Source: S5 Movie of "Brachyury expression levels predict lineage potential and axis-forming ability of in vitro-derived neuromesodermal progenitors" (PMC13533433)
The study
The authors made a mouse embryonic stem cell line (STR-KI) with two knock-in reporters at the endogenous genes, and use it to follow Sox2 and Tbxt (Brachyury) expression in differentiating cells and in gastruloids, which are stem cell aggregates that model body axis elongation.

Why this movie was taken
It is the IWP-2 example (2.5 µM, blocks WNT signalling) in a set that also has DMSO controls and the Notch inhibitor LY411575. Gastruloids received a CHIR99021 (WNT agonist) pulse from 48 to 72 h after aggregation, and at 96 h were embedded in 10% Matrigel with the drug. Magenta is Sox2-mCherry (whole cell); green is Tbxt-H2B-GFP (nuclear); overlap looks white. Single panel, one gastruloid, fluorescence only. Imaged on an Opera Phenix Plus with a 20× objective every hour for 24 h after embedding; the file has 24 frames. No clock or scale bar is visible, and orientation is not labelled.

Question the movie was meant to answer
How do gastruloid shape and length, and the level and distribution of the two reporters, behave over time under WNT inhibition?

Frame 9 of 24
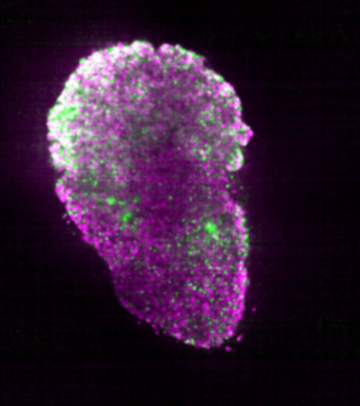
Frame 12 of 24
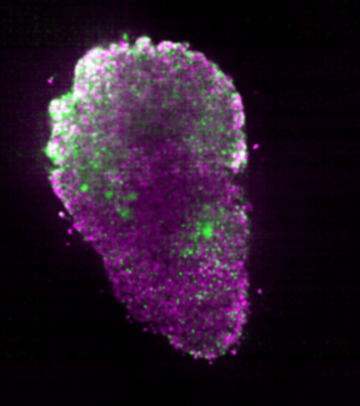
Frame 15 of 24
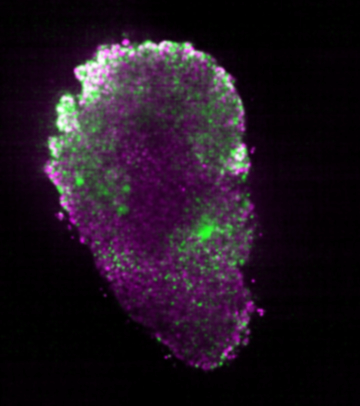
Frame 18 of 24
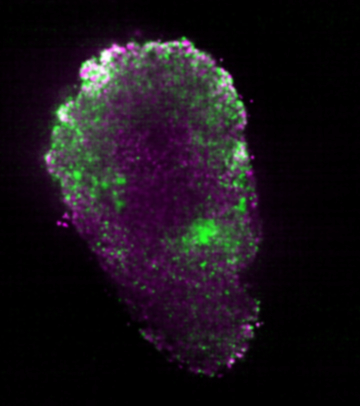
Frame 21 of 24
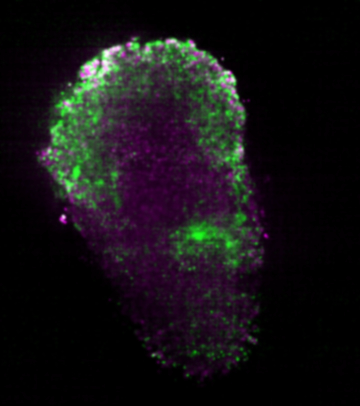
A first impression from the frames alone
A Sox2-low, Tbxt-bright cluster condenses, brightens under IWP-2, then becomes a transverse band reaching the surface. Frames: a diffuse Tbxt-positive group (frame 6) becomes compact (7-9), brightens and broadens (13-18), then forms an arched band reaching the nearby flank (20-24), while Sox2 falls around it. Brightening more than 12 h into Porcupine block is opposite to the simple expectation. Knowledge: mouse notochord Tbxt has an enhancer separate from the WNT-responsive streak promoter (PMC8722351), and gastruloid endoderm islands lie among Tbxt-positive cells (PMC9033300). Inference: this may be a WNT-ligand-independent Tbxt population that condenses and then spreads. Earlier notes say similar clusters occur in DMSO and LY411575 examples, so presence is not drug-specific; the band shape and timing are the parts to test.

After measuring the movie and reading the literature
Tbxt-bright patch persists and tightens during WNT blockade
In the one gastruloid filmed by fluorescence with a WNT blocker, a patch of Tbxt-reporter-bright cells outside the tail-like cap outlasts its surroundings and becomes more concentrated; similar patches occur in the single control and Notch-inhibitor movies, and the cause was not tested.

Untested first: whether cells converge, whether Tbxt is newly transcribed, what lineage this is, and whether IWP-2 matters. There is one IWP-2 fluorescence movie, and it supplies no z-stack, RNA or marker.

Gastruloids elongate from a posterior cap expressing Sox2 and Tbxt. Here a second Tbxt site lies beyond the waist and can be followed in 19 of 19 frames from frame 6. Its core brightness is 138, 168, 122, 200 and 141 at frames 6, 8, 11, 18 and 24. Brightening is therefore transient, and the last value equals the first. Contrast climbs from 1.8 to about 4.2 partly because the ring fades from 77 to 34.

Is signal gathered or gained? The evidence is mixed. Mean green of the surrounding box does not rise over the movie (81, 60, 73, 61). But from frame 11 to 18 a 20-px disc gains 42% without loss from the rest of the box, and its excess over background stays doubled while trunk green falls from 32 to 13. From frame 8 to 18 the gain is only 11%. I favour retention with tightening (0.4) over change in depth (0.25) and new accumulation (0.2). The cluster gets hazier as it brightens (r=-0.55), which speaks against simply coming into focus but does not exclude movement in depth. A site on the cap flank also brightens, from 97 to 153.

Sox2 falls everywhere; a local dip over the cluster is present at frames 18 and 22, not at 10.

The band is weaker. Spread increases, but the flank was equally green at frames 6-8 and the strip above it later dimmed. The peak moves inward. It is two neighbouring foci, not a cluster reaching the surface.

Similar clusters appear in 1 of 1 DMSO and 1 of 1 LY411575 movies; growth with merging is clear only in LY, and the band appears in 0 of 2. Cluster presence is not specific to IWP-2; the band's specificity is unknown at n=1.

The paper reports posterior averages over 41 IWP-2 gastruloids and, in what I read, no such cluster. Fig 4 could not be opened. All four rebuttals were searched. Nearest known is PMC5702072: heterogeneous T/Bra::GFP under IWP2 given before CHIR, and Sox17 cells just anterior to T/Bra. Coalescing endoderm islands (PMC9033300) and variable endoderm clusters (PMC13623378) are also close. What is left as new is one time course of a mid-body Tbxt cluster with IWP-2 after the pulse.

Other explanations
1) Change in depth or optical access, about 0.25. For: the signal is hazy, rises and falls back to its f6 value, the peak shifts 16 px inward, and the movie's projection is unstated (5-um z-step). Against: the cluster gets hazier, not sharper, as it brightens (normalised sharpness vs core r=-0.55; absolute r=0.13), and the rest of the box stays flat f11-18. Needs the z-stack; not excluded.
2) New Tbxt reporter accumulation independent of secreted WNT (for example notochord-type control), about 0.2. For: 42% local gain f11-18 with no loss from the rest of the box; excess stays doubled to f24 while trunk green falls from 32 to 13. Against: the core falls back by f24, no regional rise over the whole movie, no RNA or marker, n=1, and clusters also occur without WNT block.
3) Contrast alone (surround fading), about 0.1. For: ring 77 to 34, f24 core equals f6 core. Against: the core rises 122 to 200 in absolute terms at f11-18.
4) Other or mixed, about 0.05.
Endoderm grouping is a lineage sub-case of the best reading. For: published islands coalesce and Sox17 lies just anterior to T/Bra. Against: no marker here, and published T-Bra cells mainly surround the E-cad islands.

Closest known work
Nearest: PMC5702072 (opened, passages). Same: T/Bra::GFP in gastruloids under IWP2 ("delays but does not inhibit"; highly heterogeneous from 96 h), and Sox17 cells just anterior to the T/Bra domain at 120 h. Differs: IWP2 is given before CHIR, not from 96 h; no mid-body cluster in the passages read.
PMC9033300 (opened, passages). Same: groups coalesce in gastruloids into endoderm, with T-Bra cells around E-cad islands. Differs: E-cad-defined, movement to the tip, no IWP-2 in the passages returned.
PMC13623378 (opened, passages). Same: endoderm clusters near 30% of the axis, variable between 26 gastruloids. Differs: fixed, no drug comparison or Tbxt timing.
PMC8722351 (opened, passages): Wnt-responsive T-streak promoter is not sufficient for notochord; separate enhancer region. Plausibility only.
PMC10584899, PMC10651091: search abstracts only, not opened.
Left as new: only the time course of one mid-body Tbxt cluster with IWP-2 given after the CHIR pulse.

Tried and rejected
My earlier conclusion that the signal is mostly redistributed was withdrawn: a check shows a 42% local gain f11-18 with no loss from the rest of the box. The earlier statement that cluster sharpness does not change was also wrong: normalised sharpness falls as the core brightens (r=-0.55). Tracking before f6 locked onto the flank margin and was not used. A left comparison spot drifted to the cap, where it rose from 97 (f10) to 153 (f22): another Tbxt site brightened too, so brightening is not unique to the cluster. A fixed left box fell from 57 to 12, though tissue moved out of it. Thresholded aspect ratios were unstable; second moments were used. In S3 the tracker jumped, so no DMSO growth rate is claimed; S7 saturates. Rejected: bleaching or saturation as cause of brightening; outward movement of the cluster peak to the surface.

